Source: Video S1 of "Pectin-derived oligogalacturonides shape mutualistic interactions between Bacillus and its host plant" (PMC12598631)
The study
The authors study oligogalacturonides (OGs), fragments of the plant cell-wall polymer pectin, including those released by the enzymes of the root-associated bacterium Bacillus velezensis, and test how plant roots and leaves respond to them.

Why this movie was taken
It is the water control of a set of three; the other two roots received long OGs (10 to 15 units) or the bacterium's OGs. A five-day-old Arabidopsis thaliana seedling carries the calcium sensor UBQ10::GCaMP3 (brighter when cytosolic calcium rises). 10 µl of water was applied at the root tip. A single root is filmed by fluorescence stereomicroscopy and shown in false colour with a fixed scale, blue (3000, low) to red (8500, high). The methods give one frame per 2 s for 6 min after application, which fits the 181 frames; no clock is printed, and the exact moment of application relative to the first frame is not marked. Scale bar 0.05 cm.

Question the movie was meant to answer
Does the calcium signal in the root change over time after water is applied at the tip, and if so where and when?

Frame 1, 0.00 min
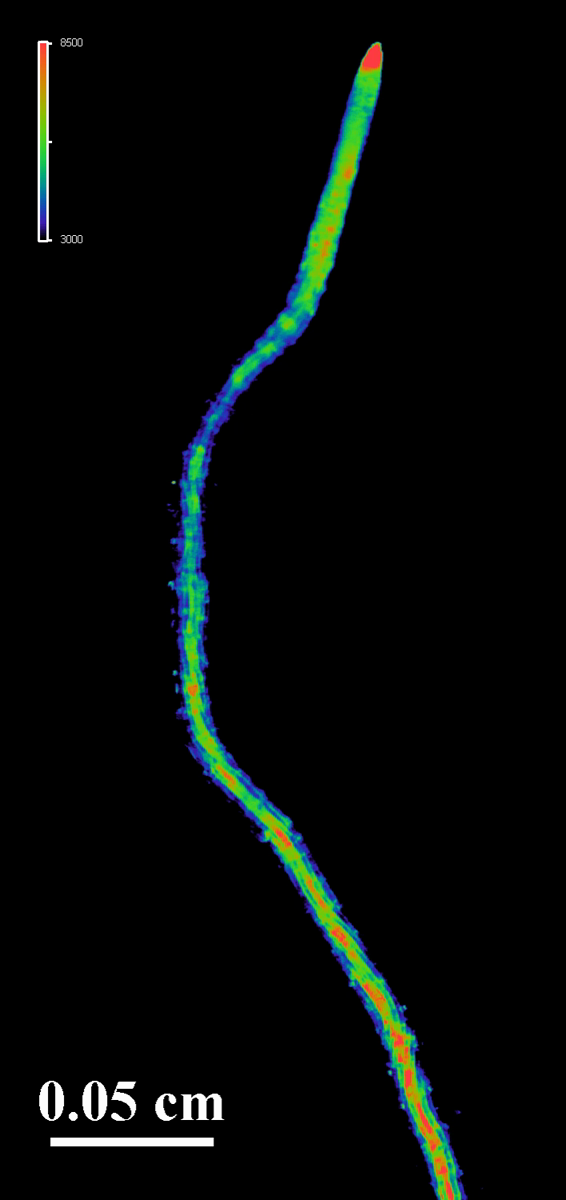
This Arabidopsis root carries its own calcium reporter. GCaMP3, driven in most cells by the UBQ10 promoter, fluoresces more when cytosolic calcium binds it. Root cells normally keep that calcium very low by pumping it into the vacuole, the ER and the wall space; when channels open, calcium rushes in and acts as a signal. In other work, touch, osmotic change and wall fragments such as OGs can all trigger this. Water carries no OG, so this control tests what the droplet's mechanical or dilution effect does alone.

In this first frame the root shows a standing pattern along its axis. The apex, covering the cap and probably the youngest meristem, is at the top of the scale, so a further rise there would be hidden. Behind it, the meristem and elongation zone are intermediate, with scattered brighter patches. Signal is lowest where the root thins and early hairs probably emerge, then rises shootward in the central cylinder, flanked by dimmer outer tissue.

GCaMP3 is not ratiometric, so small, cytoplasm-rich cells, sensor abundance and tissue thickness could explain much of this pattern. Whether the root is at rest or already responding cannot be judged from one frame, since the moment of application is unmarked.

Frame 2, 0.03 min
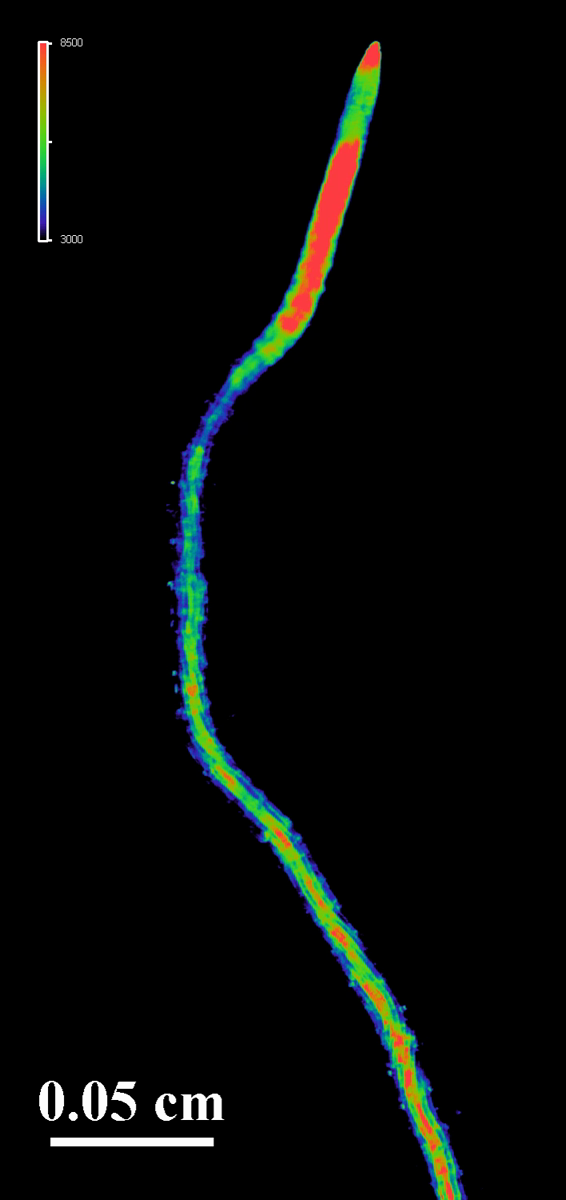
Cells of the elongation zone have sharply raised cytosolic calcium within a single 2 s interval. GCaMP3 climbs from intermediate to the top of the scale from roughly 0.3 to 0.9 mm behind the tip, becoming patchier and weaker shootward. The meristem just behind the apex barely changes, nor does the mature root, so this is neither a whole-root response nor a general brightening. The apex shows no rise, though its saturated part could hide one.

Water alone can evidently trigger a calcium transient here. Probably the droplet's touch or sudden hypo-osmotic swelling stretches the membranes of these fast-expanding, thin-walled cells and opens mechanosensitive channels, letting calcium in from the wall, perhaps with release from internal stores; in other UBQ10::GCaMP3 roots a drop of control solution raised calcium too, and touch or hypo-osmotic shock was suspected (PMC7503278). The rise fills the zone too quickly to tell simultaneous activation from a fast wave; root calcium waves of about 400 µm/s are reported after salt stress (PMC9871814). The first frame is not a safe resting baseline for this zone: it was already patchily brighter than the tissue shootward of it, which could be the onset of this rise.

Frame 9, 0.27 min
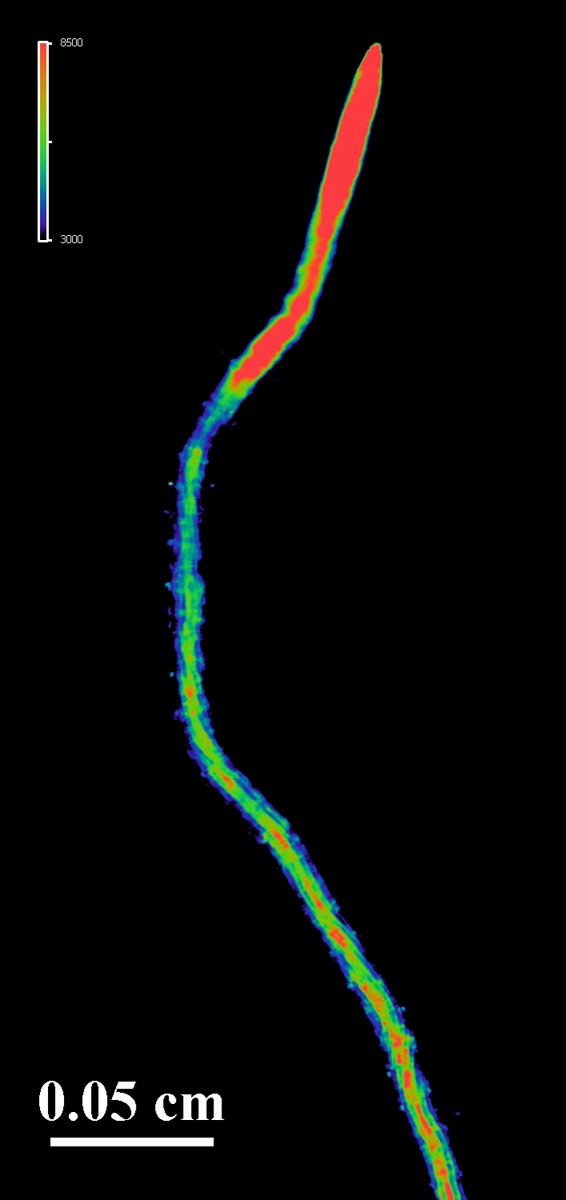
The calcium rise is spreading out of the elongation zone in both directions. Meristem cells that had lagged now join in: high GCaMP3 signal closes in on the apex over about 10 s, roughly 20-30 µm/s, until the whole tip is saturated. So the meristem is delayed, not unresponsive as it first seemed. Shootward, the edge advances about 200 µm, mostly within the first 6 s, then slows to a creep near 1.15 mm from the tip; the mature root stays essentially unchanged.

Because the elongation zone precedes the meristem, the response does not simply follow distance from the tip where the water landed. Cells may relay calcium to neighbours, or each region may respond at its own pace to the same stimulus; with a capped scale, a graded, slower rise would also look like a moving front.

At about 0.6-0.8 mm, in the shootward elongation zone, GCaMP3 has begun falling in the last few seconds. The flanks dim first and the saturated core thins, so cells there are probably starting to pump calcium back out of the cytosol, although thinner tissue at the edges would also drop below the cap first.

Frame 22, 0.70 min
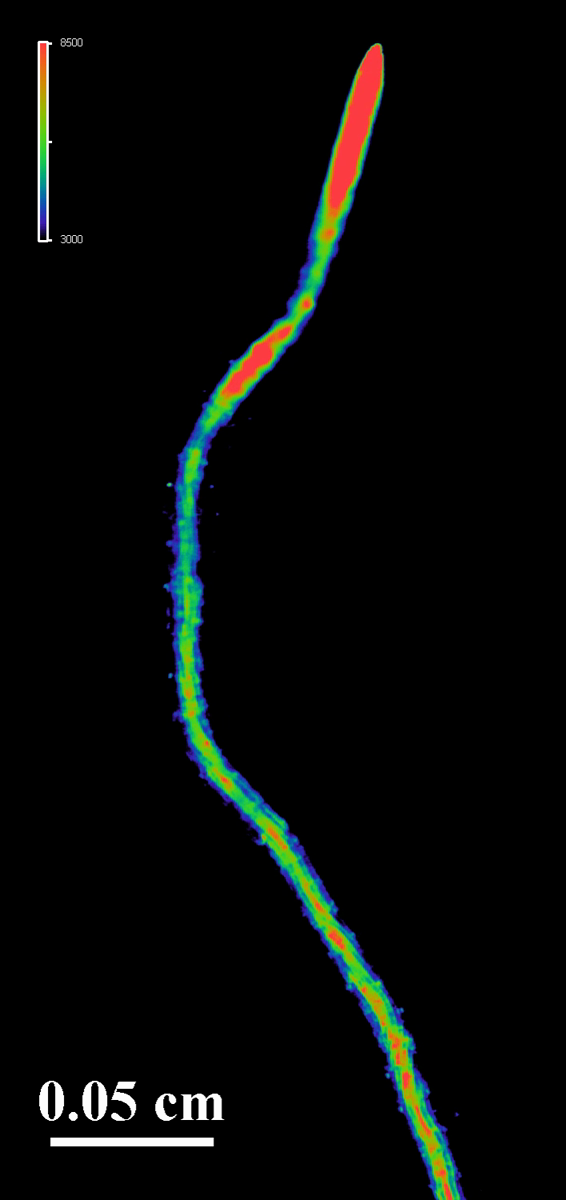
Cells in the middle of the responding region are clearing calcium from their cytosol, so the response breaks into two domains. Between about 0.5 and 0.9 mm behind the tip, GCaMP3 falls from near the top of the scale to intermediate or low within roughly 12-18 s; a few bright spots persist. GCaMP3 itself releases calcium within about a second (PMC4630588), so the fall should mostly track calcium: influx has probably weakened while calcium pumps and exchangers restore low levels.

Recovery does not hold at the tipward end of this stretch. At about 0.53-0.62 mm the signal bottoms near 0.53 min and then climbs again, so cells beside the still-saturated domain are already starting a second uptake.

The shootward domain shifts rather than only shrinking. Its saturated core thins and clears from the tipward side to about 1.0 mm, while its far edge creeps from about 1.15 to 1.19 mm (1-2 µm/s) and cells at 1.2-1.3 mm brighten weakly. Late firing at the front as well as slow clearance therefore prolongs its signal.

The meristem and apex stay saturated, so any decline there is hidden. The mature root remains unchanged, arguing against bleaching or a focus shift as the cause.

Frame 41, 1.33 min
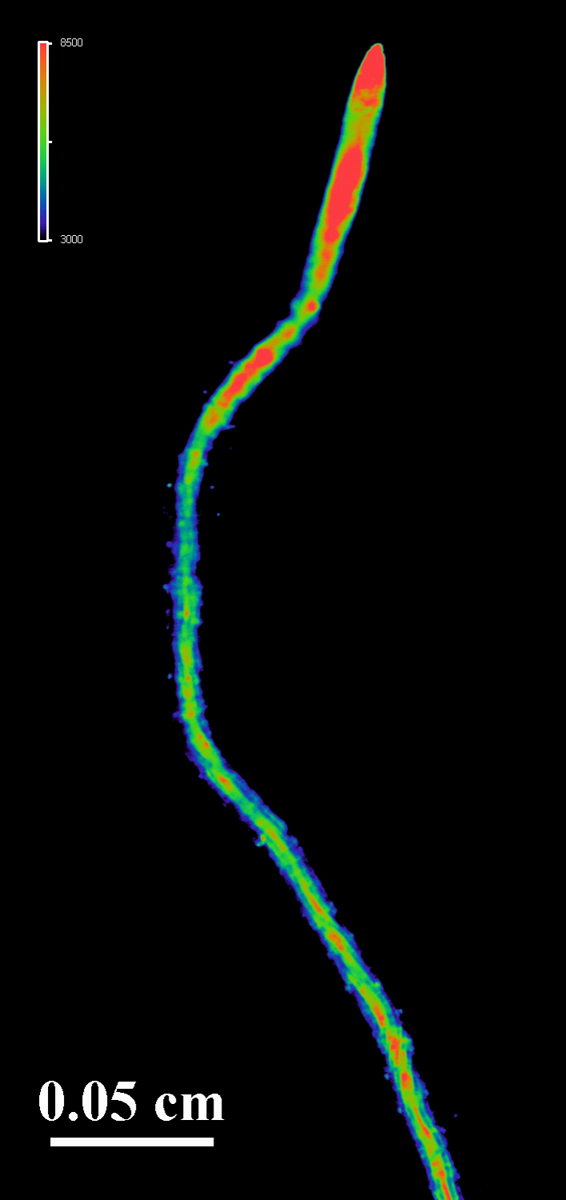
Meristem cells are now clearing their calcium, while elongation-zone cells just shootward of them continue a second uptake. From about 0.9 min GCaMP3 drops below the cap roughly 150 µm behind the tip, and the dip widens to about 320 µm, back toward the intermediate level of the first frame but still above it. The apex stays saturated, as it was at the start.

The segment between about 0.5 and 0.75 mm climbs from its tipward side. The saturated edge gains roughly 100 µm, mostly within about 20 s, or some 4-5 µm/s, and a weaker rise continues shootward, much slower than the initial response. High calcium thus shifts shootward, either by slow cell-to-cell relay or because cells re-fire at different times. Re-firing implies their channels had recovered from the first pulse; what drives it is unclear.

Around 0.9-1.2 mm, the saturated core keeps thinning, consistent with slow clearance. Just ahead of it, cells at about 1.2-1.4 mm, where the signal was lowest at the start, gain calcium slowly, so the shootward spread goes on below the cap. The mature root remains nearly steady.

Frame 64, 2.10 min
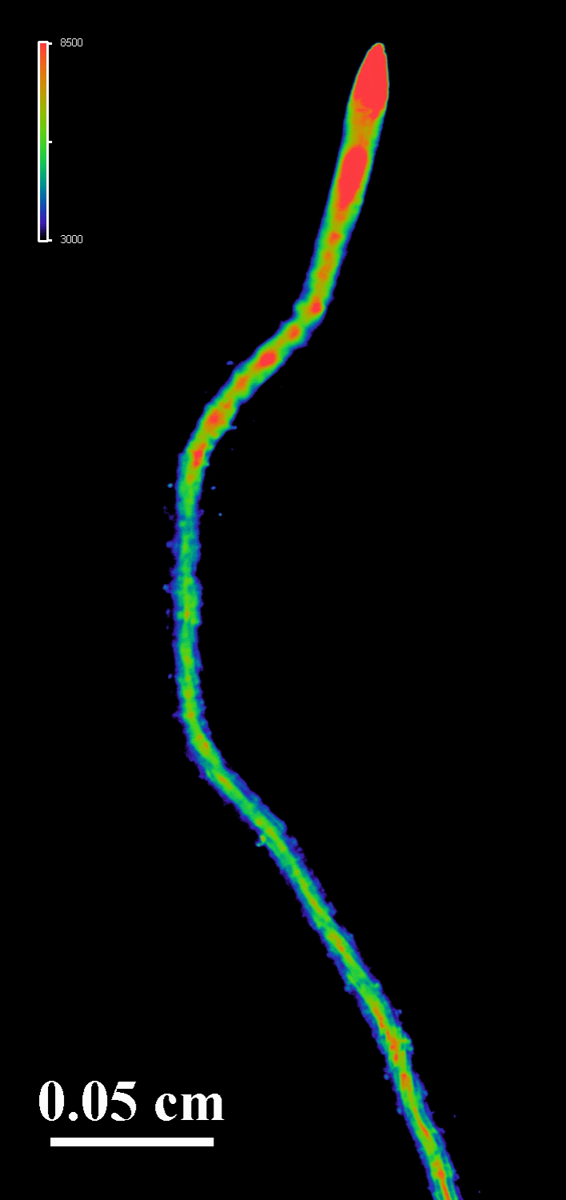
Calcium is now reorganizing slowly in several zones at once. Shootward of the elongation zone, cells at roughly 1.3-1.45 mm from the tip take calcium up. GCaMP3 rises there patch by patch, moving the leading edge about 160-200 µm in 46 s (roughly 4 µm/s), while the core behind it breaks into isolated spots as cells recover. That core's long signal may therefore include late-firing cells as well as slow clearance. Such a slow pace suggests local relay or staggered responses rather than one fast root-wide wave; osmotic calcium signals in chip-grown roots moved at a comparably slow 4-14 µm/s (PMC9871814).

The re-fired elongation cells are clearing too: their saturated zone retreats tipward by about 110 µm. At the apex, the saturated area extends about 80 µm shootward, more than half of it before 1.6 min, and the meristem dip, lowest at about 1.5-1.6 min, then starts to fill. Meristem cells are probably starting a second rise; the cap still hides its size. The older root dims only slightly.

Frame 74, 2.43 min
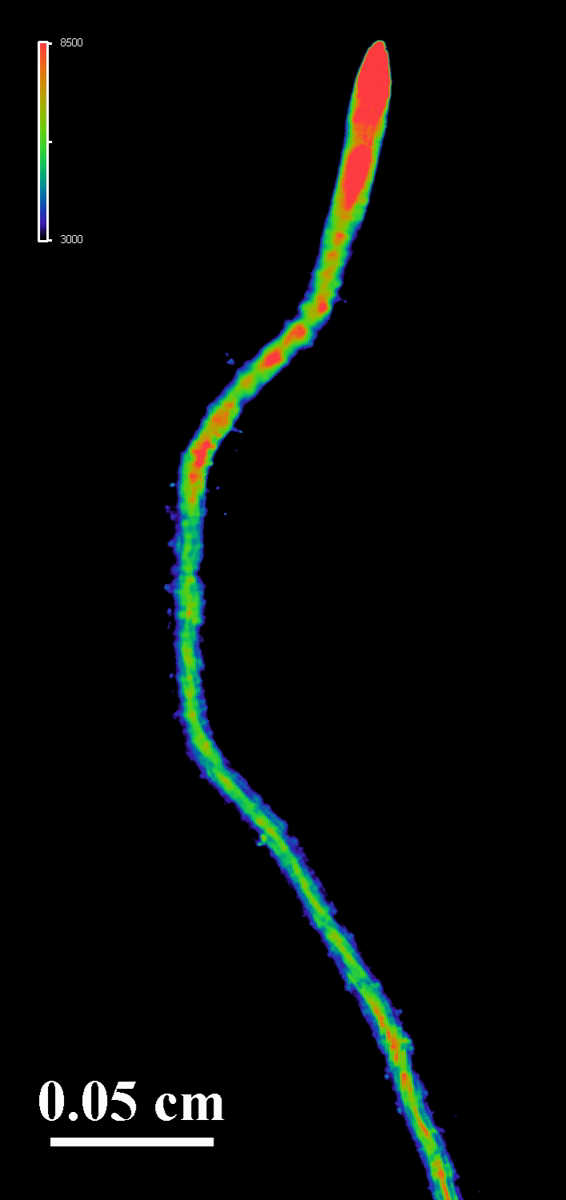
Meristem cells are taking calcium up again, strengthening the case for a second rise. The trough they had cleared, about 0.2-0.3 mm behind the tip, is filling: saturated GCaMP3 signal extends roughly 30 µm shootward from the apex, and the cells left between it and the re-fired elongation zone brighten toward the cap. That elongation zone keeps nearly the same saturated extent, while tissue just shootward dims slightly. The rise probably reflects meristem channels reopening, fed either from apical cells or by re-firing in place; the capped apex hides which cells lead. The root shifts by only a few micrometres meanwhile, and the filling began before that, so movement is an unlikely cause.

Farther shootward, the leading edge still creeps on, now at about 1.5 mm, gaining some 60-70 µm in 20 s (about 3 µm/s). Cells around 1.4 mm brighten while those well behind them, near 1.1-1.2 mm, fade, so each patch seems to fire and recover in turn. This fits slow local relay or staggered responses. The bright spots near 1.0 mm and the mature root hold steady.

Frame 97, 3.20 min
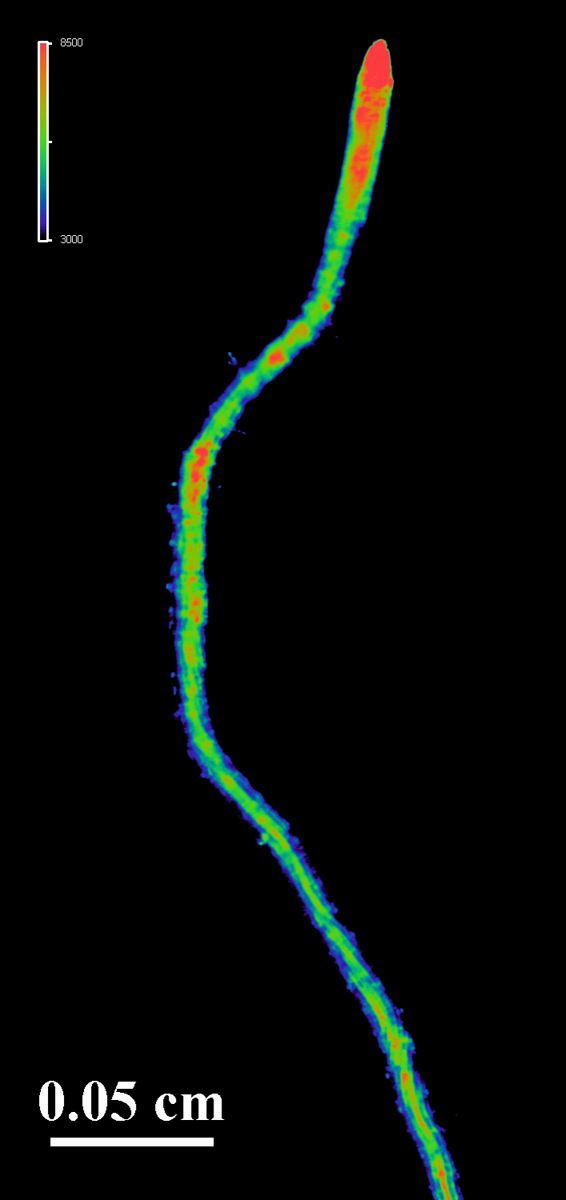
Cells of the meristem and elongation zone are ending their second calcium rise. The trough 0.2-0.3 mm behind the tip approached the cap without refilling fully. From about 2.7 min the saturated GCaMP3 area retreats tipward from its shootward end, then after about 2.9 min breaks into spots, leaving only the last 140 µm solidly saturated. Clearance has thus probably overtaken influx, slowly and cell by cell rather than in one switch-off. Between 0.5 and 1.3 mm cells keep dimming, although a shrinking bright spot persists near 1.05 mm.

Farther shootward, cells at about 1.5-1.9 mm gain calcium while the patch at 1.4 mm stays high. This rise is weaker and builds in patches, with cells near 1.9 mm brightening alongside nearer ones, so staggered local responses now seem likelier than a strict cell-to-cell front. Thinner tissue may also lower the signal. Older root beyond about 2.2 mm is steady or slightly dimmer, so general brightening cannot explain the rise.

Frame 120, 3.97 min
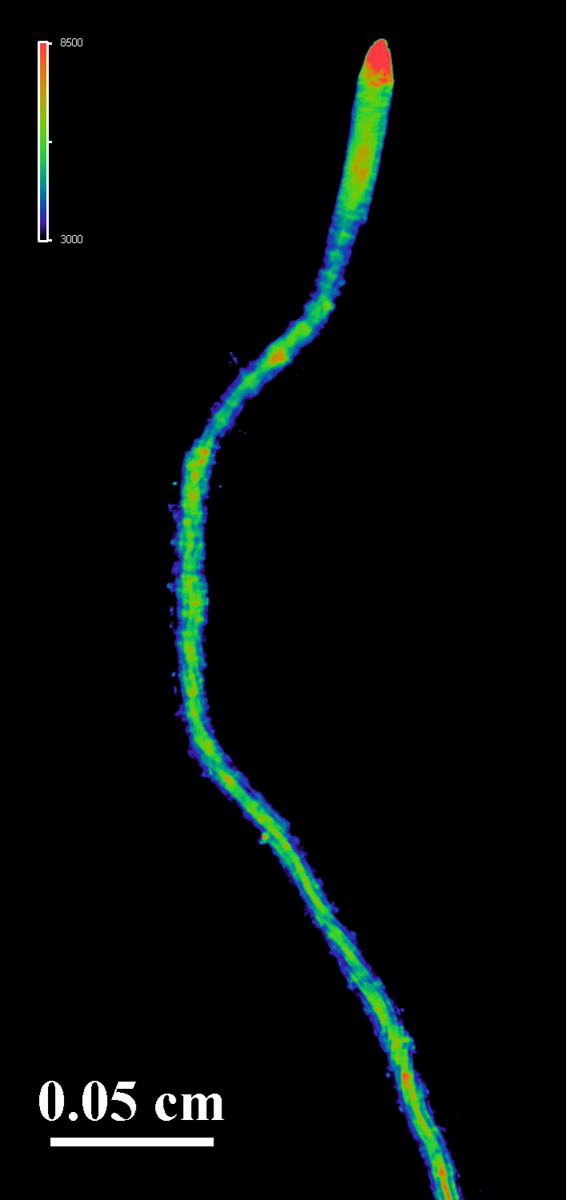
Cells along the whole responding stretch are now lowering cytosolic calcium together, and no strong new rise appears. In the meristem and elongation zone, GCaMP3 falls from near the cap to intermediate, mostly by about 3.6 min, approaching the pattern of the first frame. This decline takes tens of seconds, slower than the first recovery, so residual influx probably still opposes the pumps. The saturated apex loses its patchy shootward margin, so calcium is falling there too, although the cap hides the rest.

Farther shootward, the patch at 1.4 mm shrinks to spots below the cap, and cells at 1.5-1.9 mm dim as well, so the spread has faded rather than passed on as a strong front. The near-parallel decline suggests the stimulus is waning, perhaps as cells adapt to the water. The spot near 1.05 mm dims only slightly; sustained calcium or simply thicker, sensor-rich tissue could explain it. The older root stays largely steady, making bleaching an unlikely cause.

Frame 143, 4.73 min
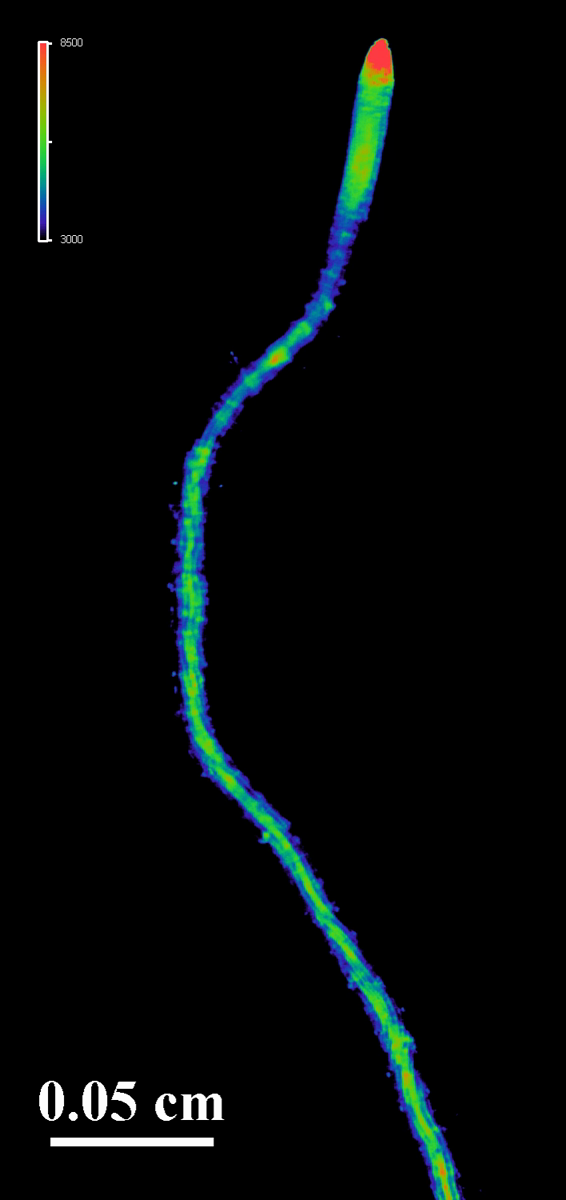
Cells of the responding stretch are finishing a slow recovery, with no new calcium rise in 46 s. GCaMP3 drifts down gradually along the whole stretch. The loss is about 11% at 0.55-0.9 mm behind the tip, where a low-signal zone is emerging in tissue that was intermediate in the first frame, so those cells now read below their starting level. Cells near 1.4 mm lose their remaining bright spots (about 13%), and those at 1.5-1.9 mm dim a little further. Pumps and exchangers are probably removing the last of the excess calcium against a small residual influx.

The meristem and tipward elongation zone dim less, by about 7%, so most of their fall was already over; their remaining signal probably reflects resting calcium and dense, sensor-rich cytoplasm. The saturated apex narrows only slightly. The spot near 1.05 mm shrinks slowly, so at least part of it was lingering calcium rather than thick tissue alone.

The older root dims by only 2-3%, so mild bleaching may contribute to this late decline, though it cannot explain the earlier, local falls.

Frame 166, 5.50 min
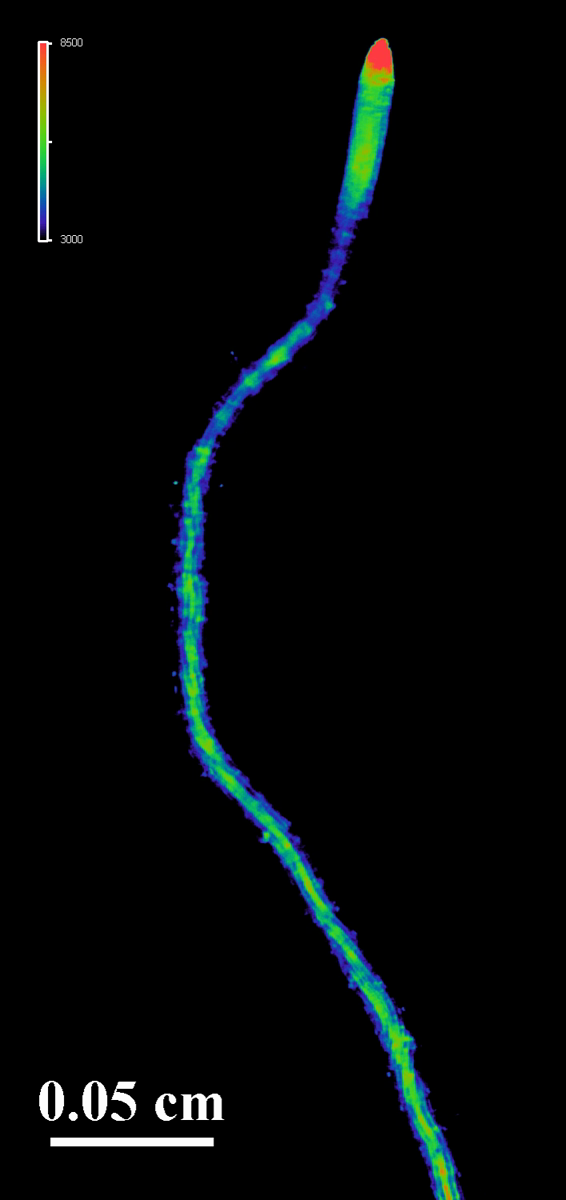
Root cells have almost finished restoring low cytosolic calcium, and no broad new rise starts. The clearest change is in the small group of cells near 1.05 mm behind the tip: their GCaMP3 signal holds, even brightening very slightly, for about 15-20 s, then slides from near the cap to intermediate by 5.5 min. Because this spot fades more than the tissue around it, lingering calcium probably supplied much of its signal. Pumps and exchangers there have probably now overtaken a weak, persistent influx.

Cells at about 0.55-0.9 mm dim by another 6-7% and sink further below their level in the first frame. They may have been active already at the start, or may now undershoot. The meristem and elongation zone just tipward hold nearly steady at intermediate signal, and the apex stays capped, so both are probably close to rest. The older root also dims by 1-2%, so mild bleaching may add to the drift.

For this control, water alone gave a repeated but largely reversible response, which any OG effect must exceed or differ from.

